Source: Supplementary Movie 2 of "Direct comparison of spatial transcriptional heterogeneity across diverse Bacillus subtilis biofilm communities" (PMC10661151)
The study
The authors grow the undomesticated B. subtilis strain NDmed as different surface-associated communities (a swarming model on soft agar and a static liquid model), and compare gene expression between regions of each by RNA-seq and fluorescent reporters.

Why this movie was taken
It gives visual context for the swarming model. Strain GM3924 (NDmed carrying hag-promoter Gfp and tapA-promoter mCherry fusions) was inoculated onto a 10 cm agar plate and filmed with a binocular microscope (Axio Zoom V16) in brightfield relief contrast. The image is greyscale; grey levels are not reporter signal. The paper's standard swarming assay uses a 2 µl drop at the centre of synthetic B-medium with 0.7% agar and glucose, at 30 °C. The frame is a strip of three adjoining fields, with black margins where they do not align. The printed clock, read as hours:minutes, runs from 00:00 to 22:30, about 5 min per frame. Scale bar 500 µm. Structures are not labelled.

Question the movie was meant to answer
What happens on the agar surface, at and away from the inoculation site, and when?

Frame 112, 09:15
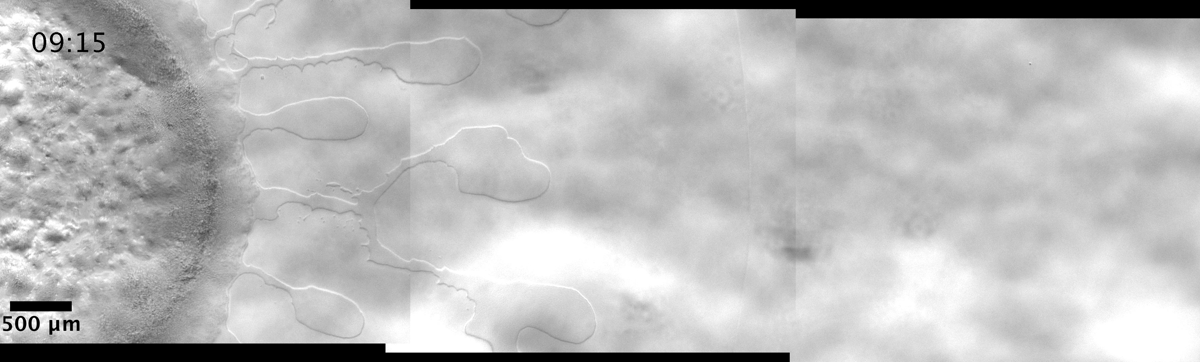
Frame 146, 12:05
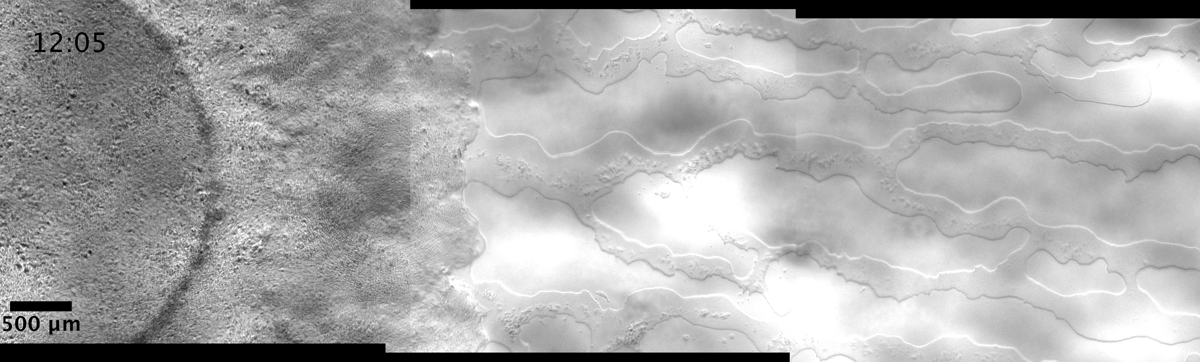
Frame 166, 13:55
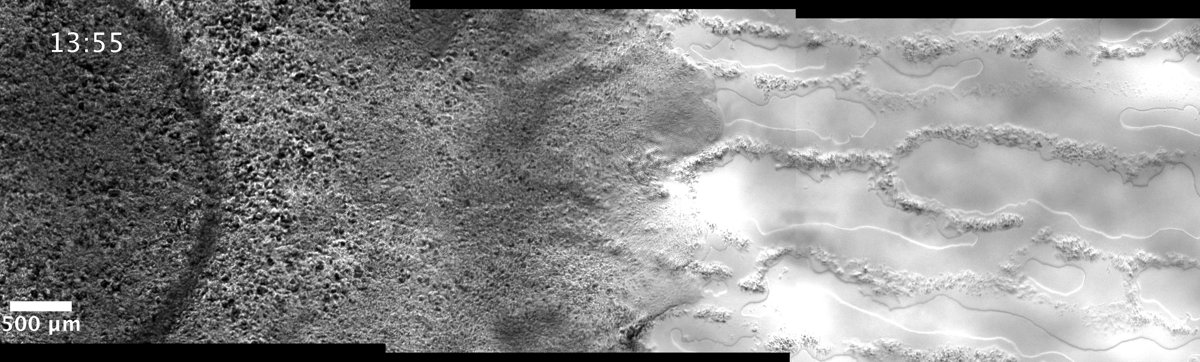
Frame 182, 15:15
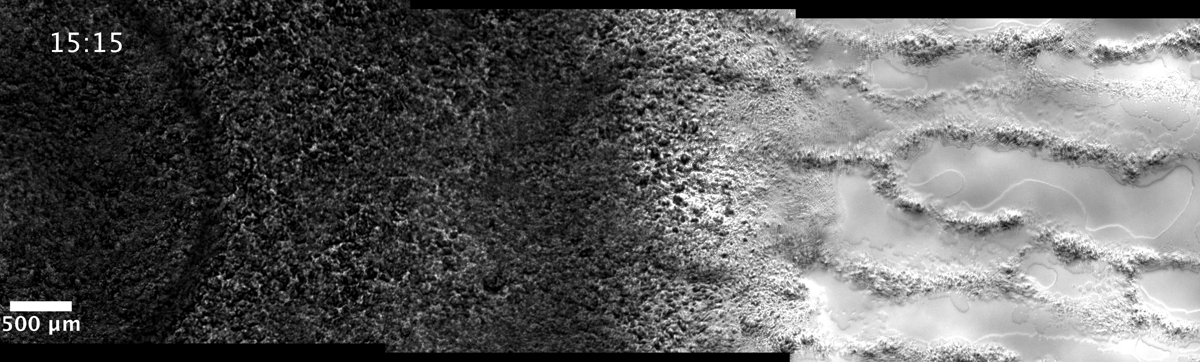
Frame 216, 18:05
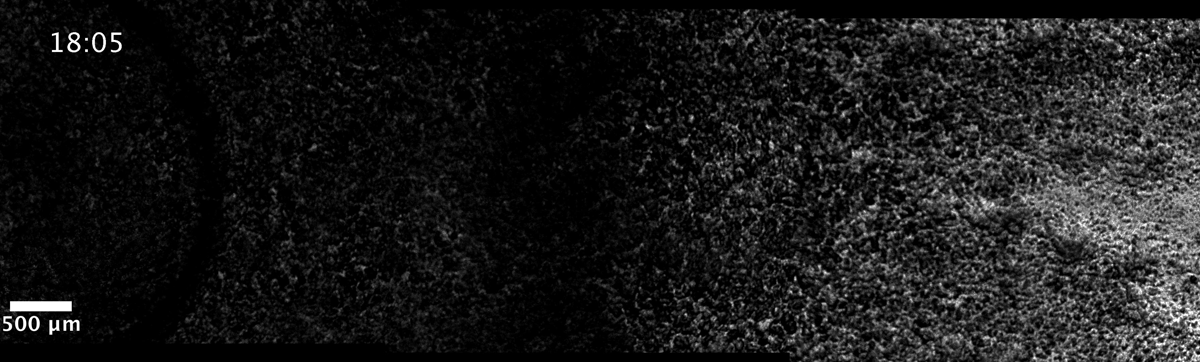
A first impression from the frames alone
An arrest wave runs outward through the flowing sheet before matrix reporter rises. By the notes' measurements, flow stops at the centre by about 13:50, about 2 mm beyond the rim by 14:30, 4 mm by 15:10 and last in the outer field by about 16:30. The companion reporter movie, not visible here, reportedly shows tapA-promoter mCherry rising 45-90 min after the local stop. Inference: settling may precede or help trigger matrix expression, or crowding or nutrient loss may drive both. The order argues against tapA-dependent matrix being what first halts the layer.

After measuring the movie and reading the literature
Swarming layer freezes outward before matrix reporter glows
On one Bacillus plate, the flowing cell layer stops as a wave spreading outward from the inoculation site, and most of the visible matrix-gene reporter appears at each spot about 70 minutes later, though reporter delay leaves open which process starts first.

This rests on one plate. No perturbation, replicate or time-resolved eps reporter was available, so the cause is untested.

A cell sheet spreads from the founder colony over earlier dendrites. While it flows, its texture changes completely between five-minute frames; then it freezes. Frame-to-frame correlation shows the freeze moving outward, with no reversal in 21 of 21 bands: about 13:40 at the founder rim, 14:25 two millimetres out, 15:15-15:40 at four and 16:35 near six. The first reader's times broadly hold. Green fluorescence from the same plate gives the same front within three frames in 17 of 17 bands between x=240 and 880, but disagrees by 13 frames at x=160 and six at x=920. The freeze is incomplete in the outer sheet, where texture is lost within two hours, and single cells are unresolved.

The front moves at about 54, later 30, um/min against 14 for the sheet edge, and catches it. Flow lasts from about 245 to 50 minutes before stopping, and opacity at the stop varies, so neither alone sets it.

Visible tapA reporter comes later. Red precedes brightfield arrest in 236 of 45,000 pixels nearest the founder and 8 of about 95,700 farther out; median lag is 70-75 minutes, 100 outermost. Using green for arrest, one zone reaches 1,447 of 27,000. Dropping the need for persistence changes little. With the most sensitive cut-off, however, faint red comes first in 3-5 of 18 bands, by up to 35 minutes. Back-extrapolated onset falls after arrest with two curves, and mostly before it with a third; mCherry maturation is not removed. A stitching seam adds 25-35 minutes locally. So the order of bulk visible signals is sound. The order of promoter activation is not resolved.

Nor is matrix excluded as the brake. Supplementary Fig. 15 shows epsA reporter in every swarm zone, even tips, at a single time, so tapA is a partial readout of matrix. That same image also shows that epsA expression need not prevent movement.

I favour one spreading cue that stops motion and starts the biofilm programme, at about 55%; arrest driving tapA remains possible. Local red and arrest correlate only moderately, in five of seven bands.

The source paper says that the multilayer transition spreads from the dendrite base and that tapA begins at 14-15 h; I found no arrest front in the passages and figures examined. The nearest known result, PMC9759580, names a 'motility arrest front' in B. subtilis colonies, running outward and present without epsA-O. What is left is a swarm-sheet case with a tapA reporter on the same plate.

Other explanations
1. Arrest triggers tapA (first reader). For: visible order in nearly all pixels; 1.5 and quadratic onset fits. Against: 3-5 of 18 bands show faint red first; maturation not removed; correlation within bands is weak. About 20%.
2. Matrix (eps products) or the EpsE clutch stops the layer first. For: Supplementary Fig. 15 shows epsA reporter in all four swarm zones including tips, and tapA in dendrites, at its single time point, so matrix genes can be on without bulk tapA signal. Against: PMC9759580 saw an arrest front in an epsA-O deletion and excluded EpsE there; and eps reporter at moving tips shows that it need not stop cells. About 15%.
3. Physical jamming or drying with no genetic link. For: sharp front. Against: opacity at stop is not constant. About 8%.
4. Darkening or focus artefact. Against: same front in green over 17 bands. About 2%.
Measurement faults affecting the size of the lag: the seam at x about 410 delays red by 25-35 min while arrest moves 10 min (non-seam controls 0-10 min); red drops at frames 199-203 then saturates.

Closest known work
Nearest, PMC9759580 (passages opened): B. subtilis 3610 colony on MSgg; a flagella-dependent moving zone stops by a 'motility arrest front', abrupt, from the middle outward, present without epsA-O; EpsE ruled out; mechanism open. Left as new here: a dendritic swarm sheet, a front that overtakes the sheet's edge, and tapA reporter timing on the same plate.
PMC9200279 (passages opened): non-moving biofilm centre grows radially; matrix producers nucleate stationary aggregates. No local arrest-to-tapA lag seen.
PMC10686836 (passages opened): maps of non-motile cells, speed and eps in swarms; motility genes match speed only weakly. No sheet arrest front seen.
PMC7963483 (passages opened): stressed swarms slow, form multilayers and raise tapA.
PMC5296600 (passages opened): same dendritic system; quiescent stems, multilayering from base.
PMC9486643 (passages opened): biomass motion in matrix mutants of colony biofilms.
Search abstracts only, not opened: PMC3000366 (EpsE clutch), PMC10134886 (slow growth and matrix).

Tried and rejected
Clock jump as cause: rejected. Darkening as cause: rejected over x=240-880 by green. Persistence filter creating the lag: tested without it, counts barely change. Fixed flow duration or opacity as trigger: not constant. Promoter-onset extrapolation to fix the order: inconclusive. Movie 1 as repeat: unresolved. Outermost field: not measurable.

